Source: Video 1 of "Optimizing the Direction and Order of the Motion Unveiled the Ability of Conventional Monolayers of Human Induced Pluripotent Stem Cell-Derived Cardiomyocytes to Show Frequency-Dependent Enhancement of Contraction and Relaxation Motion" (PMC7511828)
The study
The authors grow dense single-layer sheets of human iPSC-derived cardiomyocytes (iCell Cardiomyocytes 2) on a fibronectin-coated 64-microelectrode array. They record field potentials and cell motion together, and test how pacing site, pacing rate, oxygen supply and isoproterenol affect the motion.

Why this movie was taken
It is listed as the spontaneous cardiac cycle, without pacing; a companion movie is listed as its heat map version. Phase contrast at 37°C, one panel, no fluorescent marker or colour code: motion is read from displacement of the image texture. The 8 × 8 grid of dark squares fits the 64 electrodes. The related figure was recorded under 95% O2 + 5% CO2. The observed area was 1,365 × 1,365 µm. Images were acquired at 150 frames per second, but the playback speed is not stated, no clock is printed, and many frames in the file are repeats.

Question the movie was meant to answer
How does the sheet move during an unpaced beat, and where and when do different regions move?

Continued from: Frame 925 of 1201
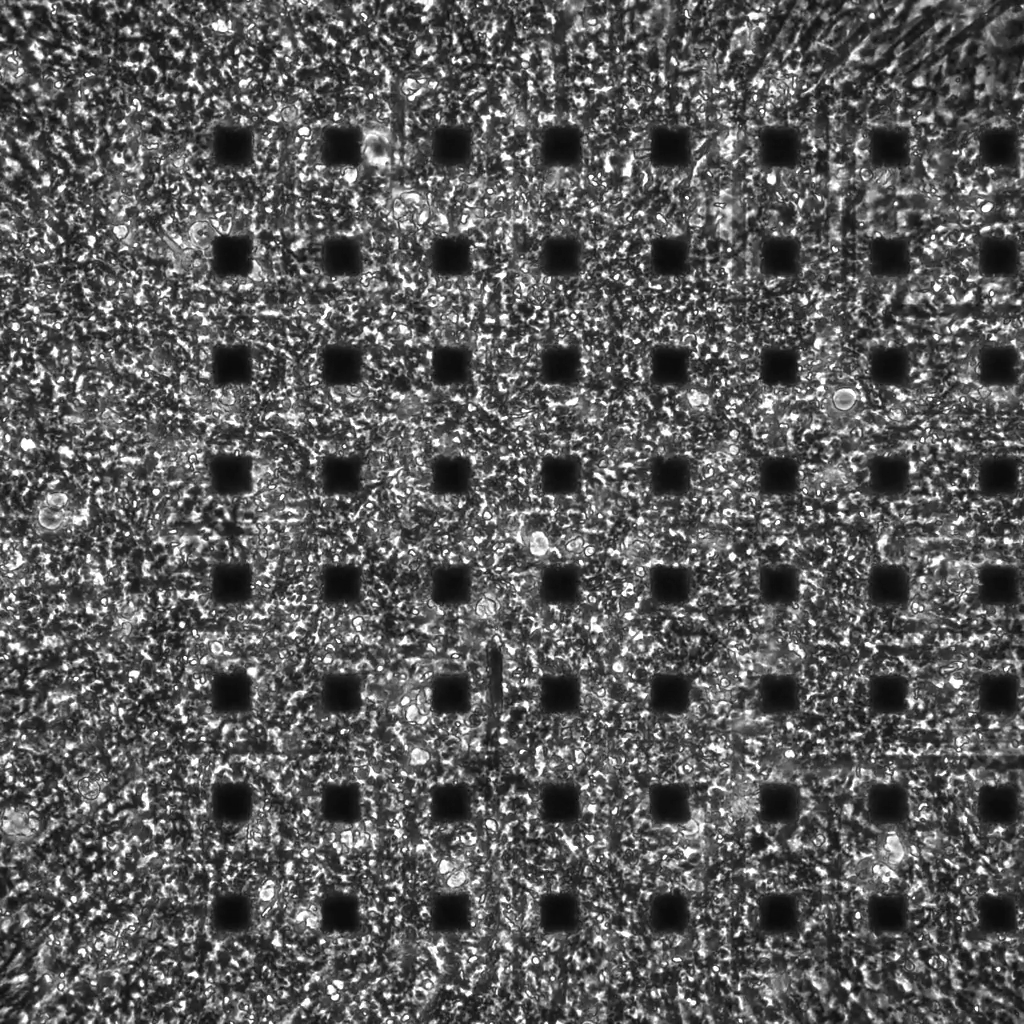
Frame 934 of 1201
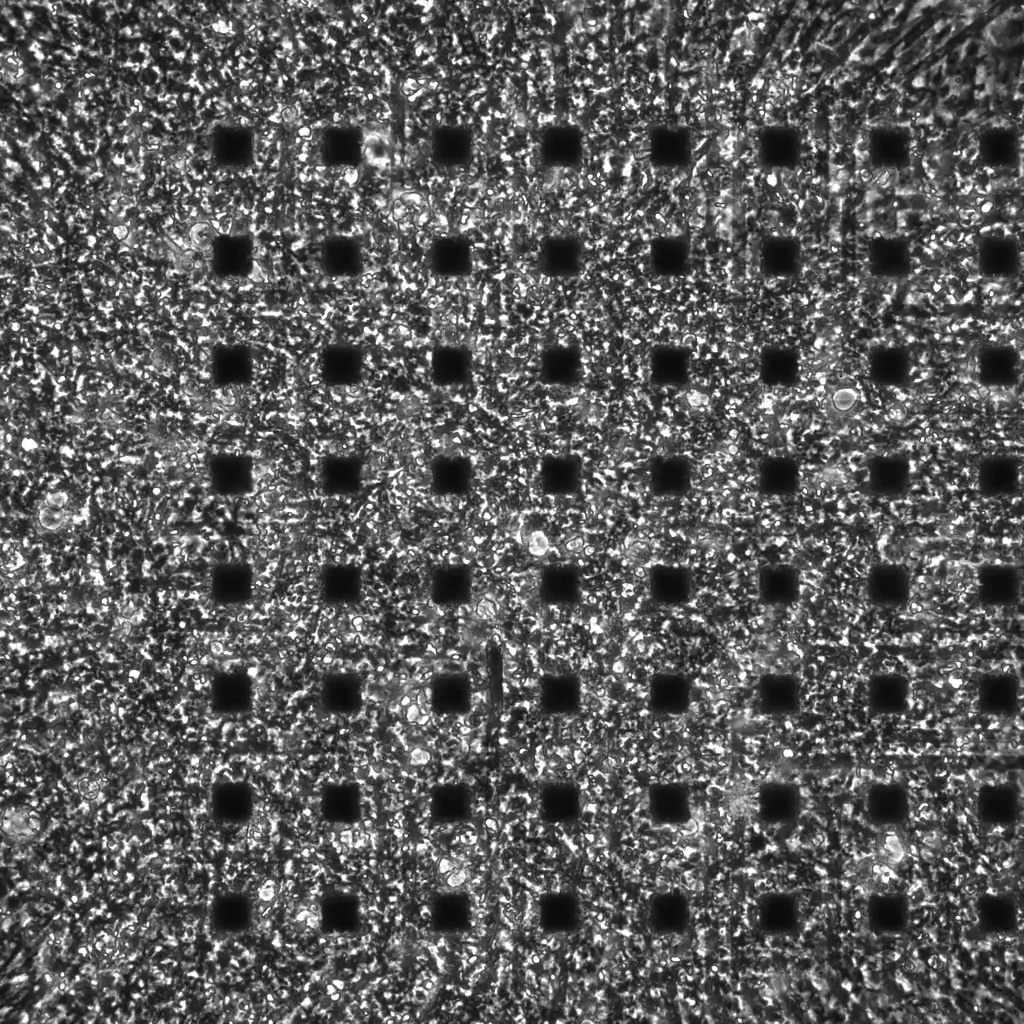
The sheet starts its fourth contraction on time. Movement begins at about frame 928, and by frame 934 a typical patch has been carried about 0.7 µm, some 37% of the stroke. Cells of the upper rows and the lower right of the array again head toward the middle electrode rows, and the rounded body near the array centre has moved about 0.7 µm in the shortening direction. Left, middle and right parts of the field start together.

The onset follows the last by about 274 file frames, as the two before did, so the rhythm is very regular. A stable spontaneous pacemaker, firing through the coupled sheet, is the simplest explanation.

Underneath, calcium is probably recruiting cross-bridges everywhere nearly at once. The lower-central cells have again hardly moved, so their delay repeats in each beat seen. It probably reflects early balance between opposing pulls, or softer or weaker cells there, more than late excitation.

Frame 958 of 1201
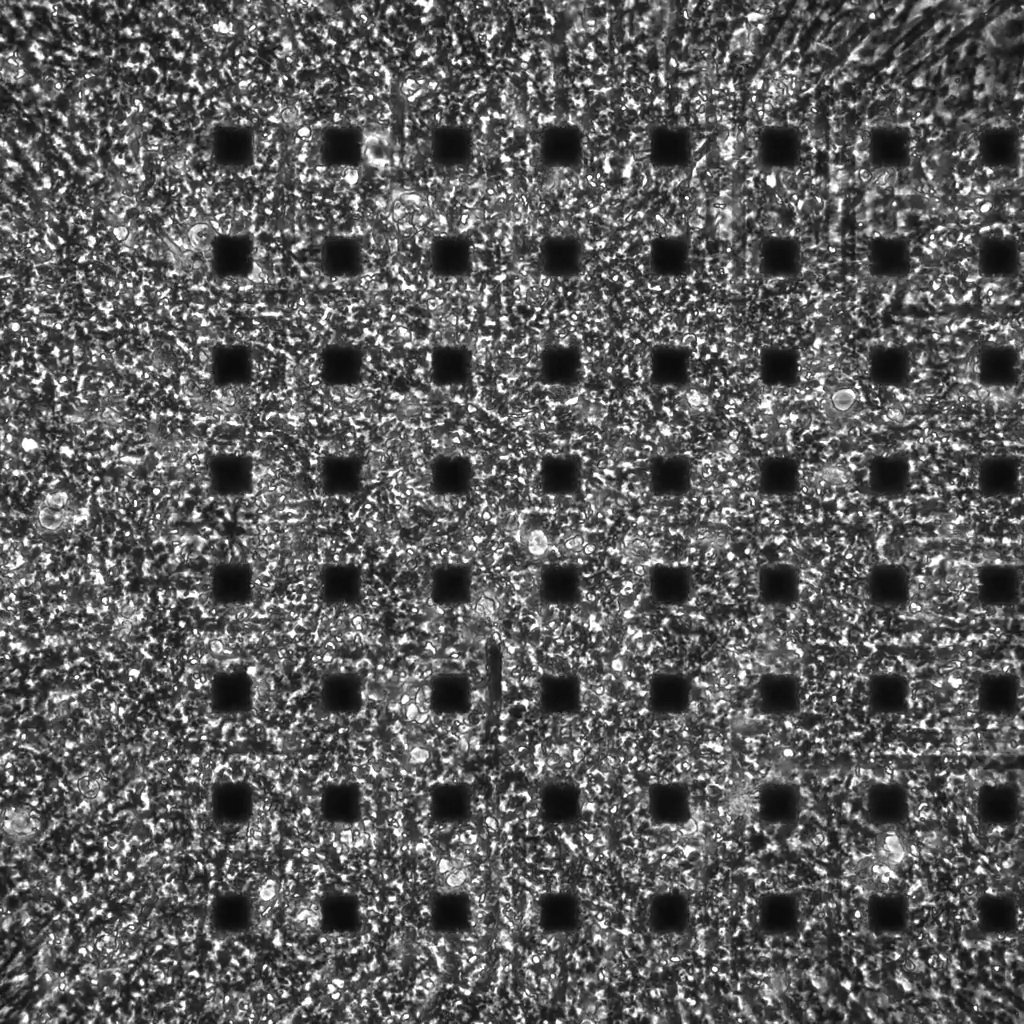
The sheet completes its shortening stroke, with the peak at about frame 955, and is just starting to release by frame 958. The rounded body near the array centre lies about 2 µm from rest, away from the electrode below and to its right, and the one beside the third electrode column about 1.4 µm. Patches in the lower right have moved furthest, and all converge on the middle electrode rows, while the electrodes stay in place.

The size and direction at the peak repeat those of the three earlier beats. Force is probably near its maximum while calcium is already falling, with elastic resistance from neighbours and fibronectin attachments limiting further shortening.

The lower-central cells catch up late in the stroke and end with more displacement than most of the sheet, although the area near them is compressed most. Calcium-activated cross-bridges in the middle rows probably draw them in through cell junctions once the early balance of pulls is lost.

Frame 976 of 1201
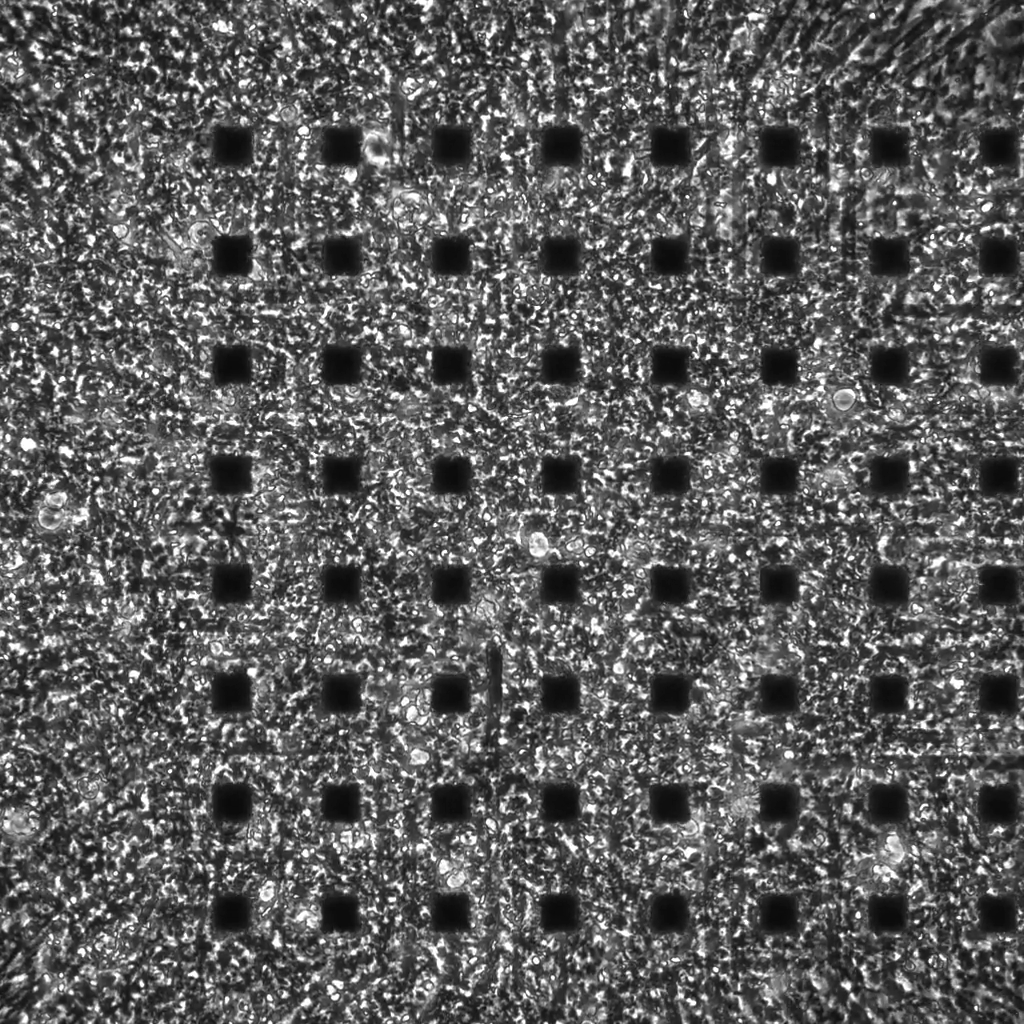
The sheet relaxes and by the end of the interval has just passed its resting position. The rounded body near the array centre travels about 3 µm, from its contracted place to about 1.4 µm beyond rest on the side of the electrode below it, while the body beside the third electrode column only reaches about rest. The electrodes stay fixed, so the lower-central cells are moving within the sheet.

SERCA and sodium–calcium exchange are probably clearing calcium, so cross-bridges let go and strained cytoskeleton and adhesions restore position. That one body has overshot while its neighbour has not shows that release is not simultaneous across the sheet.

The lower-central cells again return slightly before the rest, although they joined the contraction last. A shorter effective pull there would fit weaker or softer cells held between stronger neighbours. The relaxation comes about 274 file frames after that of the previous beat, consistent with a stable spontaneous pacemaker.

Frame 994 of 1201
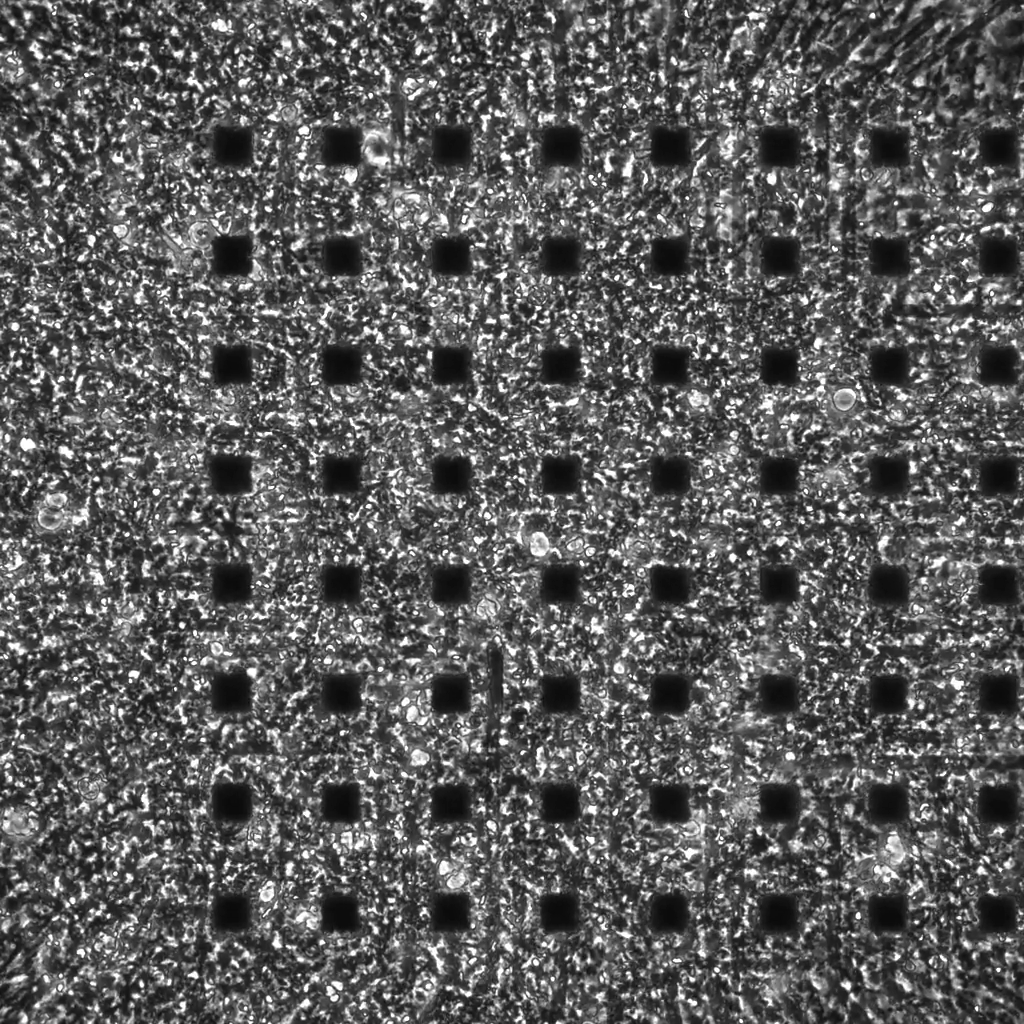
The sheet reaches its greatest displacement beyond rest, near frames 988–991, and has only begun to come back by frame 994. A typical patch lies 1.2 µm from rest at that extreme, spread away from the middle electrode rows, and still about 0.8 µm at the end. The body beside the third electrode column, which was near rest at the start, is now about 1.5 µm below its resting place, whereas the central body is already returning.

The overshoot therefore passes through the sheet with a delay between neighbouring groups of cells. This fits relaxation that proceeds unevenly, with released cells stretched by those still holding tension, better than a uniform recoil. The electrodes do not move, so it is not a shift of the whole culture.

Calcium is probably near its diastolic level in most cells, but the sheet has not yet regained rest, because passive tension is still being redistributed through junctions and adhesions.

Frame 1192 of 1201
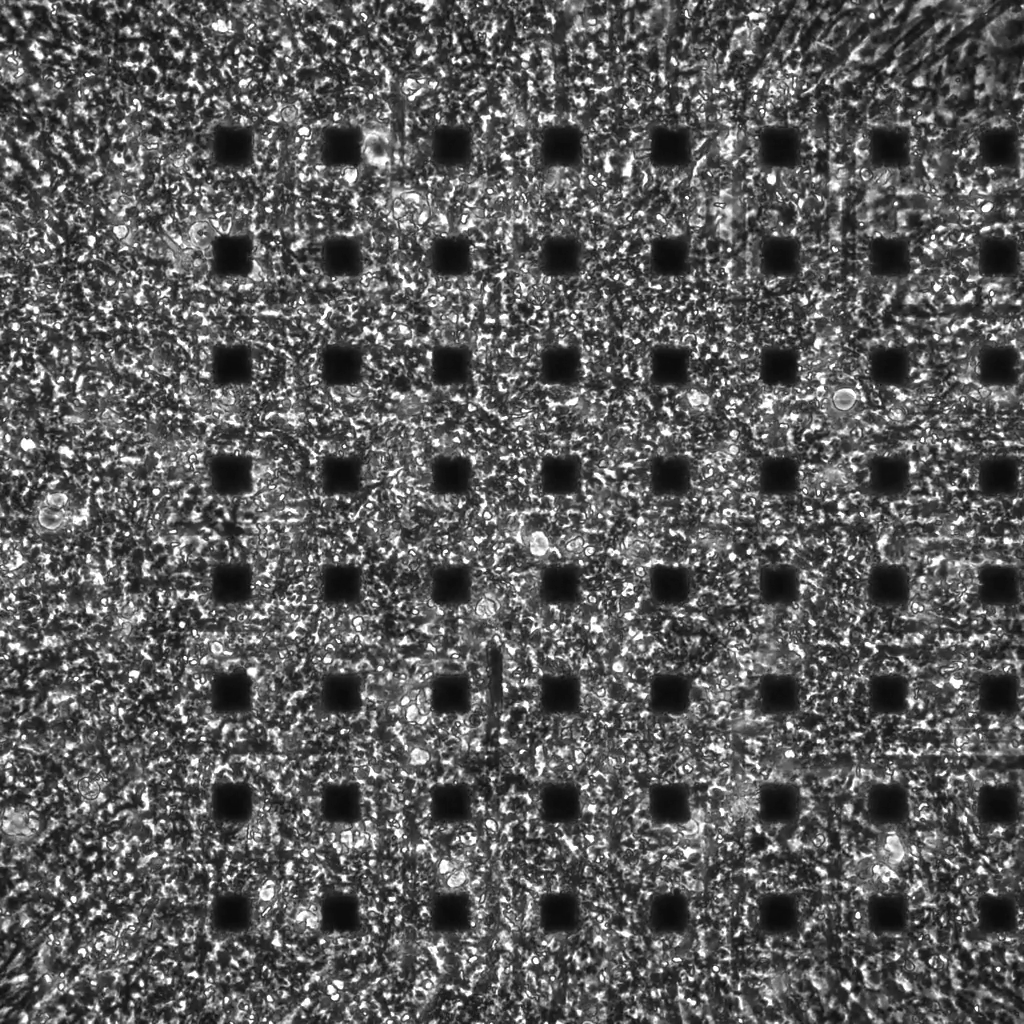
The sheet returns to rest within about 15–20 file frames and then stays in mechanical diastole for the remainder of this interval. The rounded bodies on the lower-central cells come back to their resting places, a last 0.2 µm fades slowly, and the cells end within about 0.1 µm of where they lay before the first beat. No new contraction is clear by frame 1192.

Pacemaker currents and sodium–calcium exchange are probably bringing the membrane toward threshold, while low calcium leaves few cross-bridges attached and elastic cytoskeleton and adhesions hold the cells in place.

Four complete beats have now followed the same course: tissue converges on the middle electrode rows, relaxes past rest, and settles, with a long pause before the next. Lower-central cells join the contraction late and are displaced more than most. This pattern probably reflects lasting differences in local force, stiffness and anchorage, and does not identify the pacemaker or activation route.

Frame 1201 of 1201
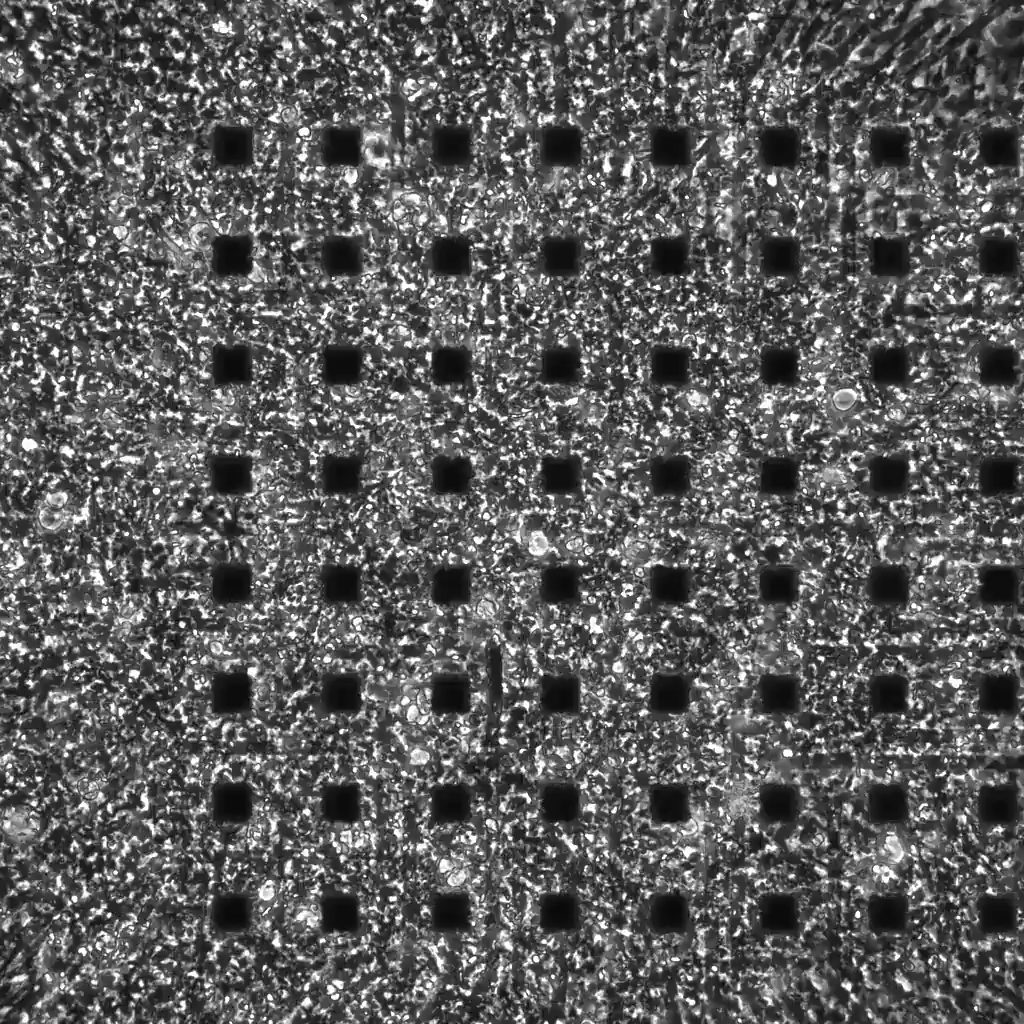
The sheet begins a fifth contraction just as the file ends. Movement is clear by frame 1195, and at frame 1201 a typical patch has been carried about 0.8 µm, roughly half of the usual peak. The rounded body near the array centre has moved about 1.2 µm in the shortening direction. Cells again head toward the middle electrode rows in the same pattern as before, so the change is real motion, although the last frame is also coded more sharply.

Calcium release is probably recruiting cross-bridges throughout the coupled sheet, as in the earlier beats. The electrical trigger itself is not visible.

This onset follows the previous one by about 264 file frames, some ten fewer than the earlier intervals, which all lay near 274. The pacemaker may have fired slightly early, but uneven repetition of frames near the end of the file would look the same. The file ends before peak, so the strength and relaxation of this beat cannot be judged.

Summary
The sheet is a coupled layer of human cardiomyocytes that sets its own rhythm. Such cells are known to depolarise through pacemaker and sodium–calcium exchange currents, share excitation through gap junctions, and shorten when calcium recruits cross-bridges. None of these steps is visible here; the movie shows only displacement.

The file holds four complete beats and the start of a fifth. Movement begins at about frames 106, 382, 655, 928 and 1195. In each complete beat the tissue converges on the middle electrode rows and peaks near frames 133, 407, 681 and 955, with a typical displacement of 1.4 µm and a maximum of about 4 µm. It then relaxes past its resting position, spreading by about 1.2 µm in the opposite direction near frames 169, 442, 716 and 989, and settles within about 20 file frames, followed by a slow tail. The sheet moves for about 85 of every 274 file frames and rests for the remainder. The first three intervals are almost equal, and the last is about ten frames shorter. This fits a stable pacemaker, but repeated frames and unknown playback speed prevent conversion to seconds.

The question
The movie answers much of this. An unpaced beat is an inward stroke, an outward stroke past rest, and a return, while the electrodes stay fixed. Upper cells move down and lower and right-hand cells move up and inward. Lower-right patches move furthest, lower-central cells move about 1.9 µm, and cells left of the array about 1.3 µm. Left, middle and right thirds start within the same few file frames, so no side leads. The lower-central cells are the exception in timing: they cover 40% of their stroke about eight file frames later than the others and return two to three frames earlier in each beat. The companion heat map of the spontaneous beat likewise shows widespread patchy motion first, and then fastest relaxation in the lower centre. Activation route, pacemaker site and true local force cannot be read.

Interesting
First, relaxation overshoots rest, so the middle of the sheet is briefly longer than at rest. Cells that relax early may be stretched by neighbours still under tension. A weaker reversal also appears in a companion paced recording, so it does not depend on spontaneous firing alone. Confidence is high for the motion and moderate for the cause. Calcium imaging with traction force measurement could show whether local tension falls at different times, and changing medium viscosity would test simple rebound.

Second, lower-central cells join late, let go early and yet are displaced more than most. They may be weaker or softer cells drawn in by stronger surroundings. Confidence is moderate, because displacement is not force. Local calcium transients and stiffness mapping could separate late activation from weak contraction. Cells still return to within 0.1 µm of rest after each beat, so no lasting slip accompanies these strains.

Third, cells near the upper-right corner look elongated and run obliquely, unlike the granular texture elsewhere, and the extreme corner moves only about 0.3–0.5 µm. They may be weakly contractile or non-muscle cells that tether the sheet. Confidence is low to moderate, because contrast also differs there. Staining for cardiac troponin T, vimentin and connexin 43 would test it.

